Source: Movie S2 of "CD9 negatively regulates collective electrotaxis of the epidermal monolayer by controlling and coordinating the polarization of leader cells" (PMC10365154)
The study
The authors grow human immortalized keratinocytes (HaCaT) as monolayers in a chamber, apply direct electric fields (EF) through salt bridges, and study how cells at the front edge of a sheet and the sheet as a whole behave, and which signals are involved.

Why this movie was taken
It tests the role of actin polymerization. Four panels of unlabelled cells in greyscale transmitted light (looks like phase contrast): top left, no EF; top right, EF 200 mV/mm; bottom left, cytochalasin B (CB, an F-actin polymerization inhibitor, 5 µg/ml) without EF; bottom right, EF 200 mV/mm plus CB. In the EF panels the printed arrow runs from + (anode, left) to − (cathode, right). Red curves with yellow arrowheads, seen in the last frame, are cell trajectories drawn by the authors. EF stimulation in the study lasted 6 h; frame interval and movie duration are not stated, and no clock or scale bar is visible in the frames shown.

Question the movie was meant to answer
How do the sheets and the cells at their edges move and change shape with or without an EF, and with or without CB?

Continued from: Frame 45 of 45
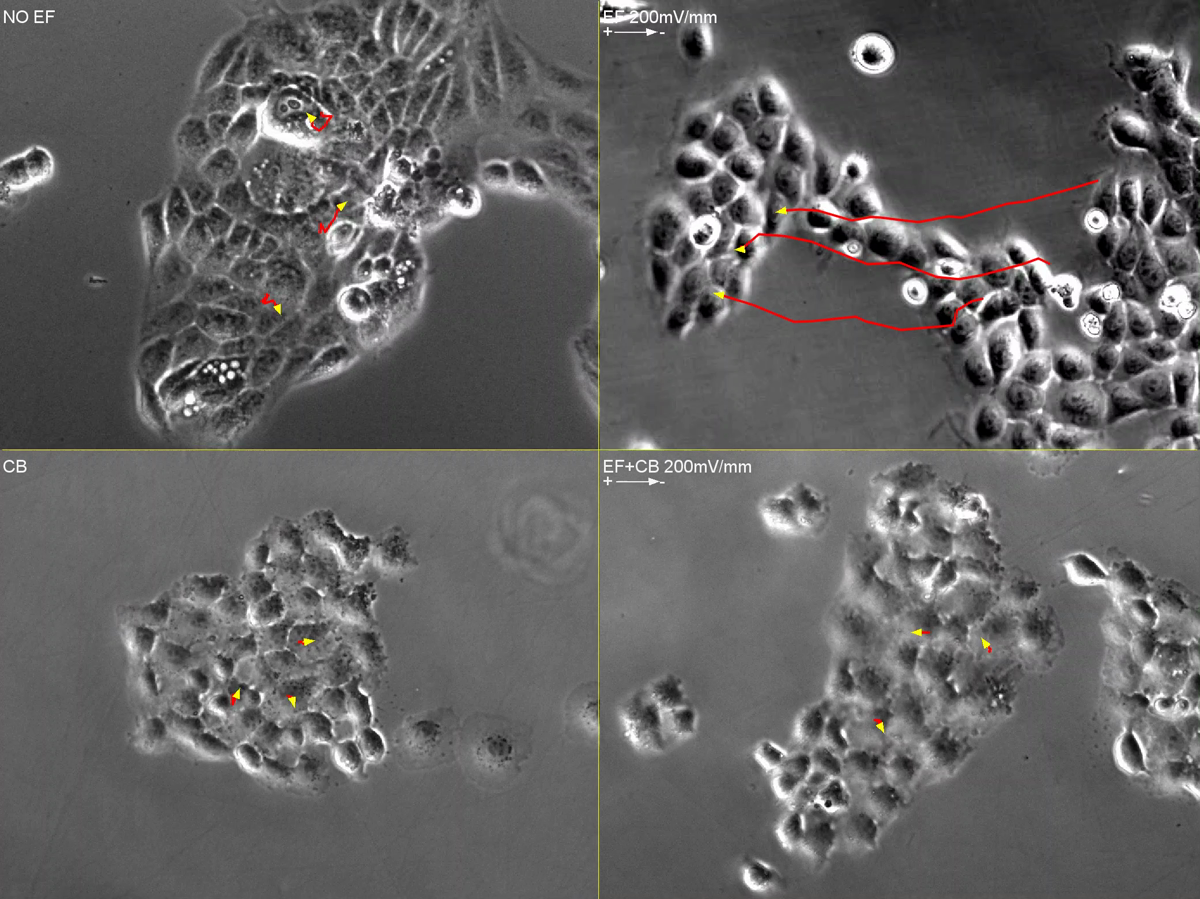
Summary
HaCaT keratinocytes crawl by assembling actin into lamellipodia, gripping the substrate and pulling on neighbours through junctions. The movie has no clock, so times are frame numbers. In the field, groups shift toward the printed anode by frame 5 and continue at a fairly steady pace to frame 45, the direction reported for HaCaT sheets elsewhere (PMC7753989). Ragged lamellipodia form at anodal margins while cathodal edges draw in. The central island becomes a narrow group extended across the field, and its three tracks run nearly parallel for roughly eight cell widths. Its trailing cells lag from about frame 9, then form a chain continuous with the cathodal colony by frame 37, so coupling is partial. Without a field, cells divide, round up, die, and extend and withdraw edges, but the sheet shifts by less than about one cell width. Under cytochalasin, both colonies stay joined and in place but are not static: throughout the movie their pointed margins soften and many cells become more domed, with or without a field, and the covered area shrinks slightly (about 3% without, 8% with the field). Probably existing filaments still contract or spreading is poorly maintained.

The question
The movie answers partly. For movement the answer is clear: field-exposed groups travel anodally (compare frames 1, 16, 25, 37 and 45), untreated sheets remodel with little travel, and cytochalasin prevents sheet displacement in either condition. Frame 45 shows long, nearly parallel tracks only with the field alone. Shape is clear in outline: anodal lamellipodia and cathodal retraction appear in the field, but both cytochalasin colonies lack active protrusion. Mechanism is less clear. The drug suppresses motility generally, so direction sensing is untested, and unlabelled cells do not show actin. Only one field of view per condition is shown, three cells are tracked in each, starting colonies differ, and absolute speed cannot be calculated; the paper's Movie S1 does show the same anodal travel in another colony.

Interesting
1. A spread cell above the central island travels anodally about as far as that island between frames 16 and 45, while its round neighbour hardly moves from about frame 25. Anodal guidance may need adhesion but not a sheet. I am confident of the motion, but it is one pair. Test: track sparse single cells, and compare spread with mitotic or integrin-blocked cells.

2. The smaller anodal island's rear advances farther than the central island's front between frames 16 and 25. Size, position or a load from trailing cells could set speed. My confidence is moderate for the difference, low for the cause. Test: use micropatterned islands of different sizes, with traction force microscopy.

3. A round cell met by the central island's front around frame 16 hardly moves, is enclosed by frame 24, and appears to emerge at the rear by frame 43, as though the sheet flowed around it. Another round cell is carried within the same island (frames 37–45). Junction strength may decide, letting a sheet trade contacts around poorly attached cells. My confidence is fairly high that it is the same cell, though it is hard to see in frames 28–32, and low for the cause. Test: label sparse cells, image E-cadherin with mitosis and death reporters, then weaken junctions by E-cadherin knockdown.

